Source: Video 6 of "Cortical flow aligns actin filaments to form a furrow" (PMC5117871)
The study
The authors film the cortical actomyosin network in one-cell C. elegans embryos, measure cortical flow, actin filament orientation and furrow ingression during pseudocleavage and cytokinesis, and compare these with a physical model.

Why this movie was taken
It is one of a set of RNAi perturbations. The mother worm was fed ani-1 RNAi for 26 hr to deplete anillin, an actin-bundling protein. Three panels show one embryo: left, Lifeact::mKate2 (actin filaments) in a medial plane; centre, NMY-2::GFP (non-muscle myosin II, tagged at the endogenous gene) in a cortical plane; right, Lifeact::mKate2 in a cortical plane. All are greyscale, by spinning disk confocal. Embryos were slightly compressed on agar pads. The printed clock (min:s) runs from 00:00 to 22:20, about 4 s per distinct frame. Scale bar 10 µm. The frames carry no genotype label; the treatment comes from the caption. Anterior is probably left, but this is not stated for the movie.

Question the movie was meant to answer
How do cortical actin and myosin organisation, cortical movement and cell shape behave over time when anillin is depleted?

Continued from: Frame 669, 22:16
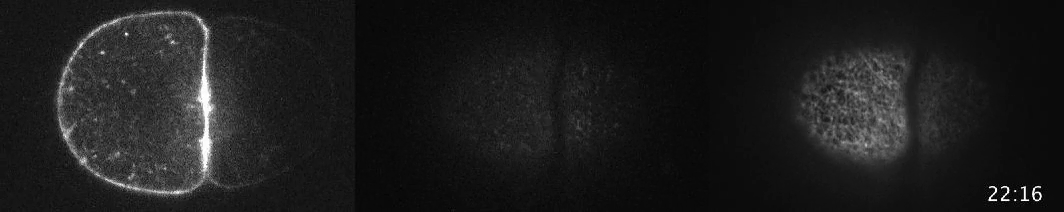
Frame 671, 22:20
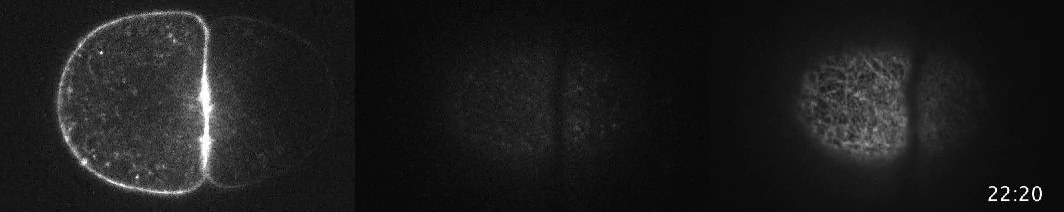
The two-cell embryo holds its new partition while its cortex keeps remodelling. The Lifeact line between the cells stays continuous, with its two broad accumulations in place and their side projections less distinct. Nothing reopens, which modestly supports completed ingression with anillin targeted, although 4 s in one plane cannot show abscission.

Some movement toward the partition persists, at roughly 4-5 µm/min in the posterior cell and up to about 2 µm/min in anterior cortex beside it, so the contraction that drew cortex into the furrow has weakened but not stopped. The anterior mesh shows thin bundles in mixed directions: an oblique pair near the partition and a bright focus near mid-patch persist, while smaller spots fade and other strands appear. Focus probably contributes to these changes, with fast filament turnover adding to them.

Many Lifeact bodies in the anterior cytoplasm move, dim or leave the plane, so they are mobile or short-lived. NMY-2 stays faint, with only sparse posterior puncta. Lifeact remains strongly anterior, but because Lifeact::mKate is inherited unequally in other work where Lifeact::GFP is not [PMC6679585], it does not by itself show how unequal the daughters' actin is.

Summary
The one-cell zygote shapes itself by redistributing a thin actomyosin cortex. At 00:00, NMY-2 puncta and an actin mesh of mixed orientation cover the whole imaged surface inside a smooth outline, and the probable anterior pole is already starting to retract. From 01:52 to 02:24 the posterior cortex thins in place, probably because a sperm-derived cue lowers RhoA activity there. The cortex then rotates sideways (about 02:48–03:50) and flows anteriorly at 5–7 µm/min until about 10:30, compressing the mesh and turning filaments across the short axis. A shallow waist forms around 04:00–05:40 beside a partial transverse band, relaxes by about 06:30, returns by 09:16 and is gone by about 11:08. Flow stops as anterior myosin falls, probably marking polarity maintenance, and anterior actin rebuilds as short-lived foci with a border near mid-cell. An apparent anterior bleb, present from about 02:00, gains a new cortex, and its stranded actin plate is gone by 14:24. From about 18:00 myosin spreads into both halves, flow restarts toward mid-cell, and an equatorial band forms by 19:04, probably under spindle signals. The furrow ingresses first from one side, then from about 21:00 also from the other. A continuous partition stands by 21:48.

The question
The movie answers this for one embryo. With anillin targeted, the cortex still clusters myosin (04:12–04:52), polarises (02:24), flows anteriorly (03:40–10:30), aligns filaments across the short axis, focuses an equatorial myosin band (19:04) and forms a partition. What stays small is shape change: before cytokinesis there are shallow waists, anterior retraction and an apparent bleb, but no ruffles or deep pseudocleavage furrow. The embryo filmed without RNAi in the same study (Video 1) ruffles, carries large myosin foci and forms a deep, one-sided pseudocleavage furrow; its flow peaks higher (about 10–12 µm/min) and its filaments align more strongly in a narrower band. Its later anterior actin foci, two-ended myosin and equatorial band look similar. One embryo of each kind, with no measure of remaining anillin, cannot firmly assign these differences to anillin loss or show abscission. Repeated focal shifts changed both signals together, and Lifeact::mKate is known to favour the anterior [PMC6679585], so actin amounts should not be compared between the halves.

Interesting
1. The posterior loses myosin before it flows. The dense-myosin edge retreats about 3 µm in 30 s (01:44–02:16) while the cortex itself creeps slightly the other way; anterior flow starts over a minute later. Local release or disassembly could therefore begin polarisation, with flow amplifying it. Confidence is high for the movement in this plane, low for the mechanism. Test by tracking single NMY-2 particles and imaging active RhoA, with and without anillin.

2. The anterior membrane apparently separates from its retracting cortex (from about 02:00), fills with cytoplasm and re-forms a cortex (09:30–14:24). Weak membrane–cortex attachment under high tension could explain this, perhaps worsened by anillin loss or compression. Confidence is moderate for a bleb, low for the cause. Test with a membrane marker and ERM-1 imaging, comparing controls and uncompressed embryos.

3. Ingression is strongly one-sided at first (20:20), then the opposite side closes just as fast (after 21:00), although other work finds symmetric furrows without anillin [PMC12013513]. Residual anillin or compression, which can itself cause one-sided closure [PMC10709429], could explain this. Confidence is high for the asymmetry in this plane, low for the cause. Test by imaging the ring end-on in uncompressed embryos while measuring tagged ANI-1.

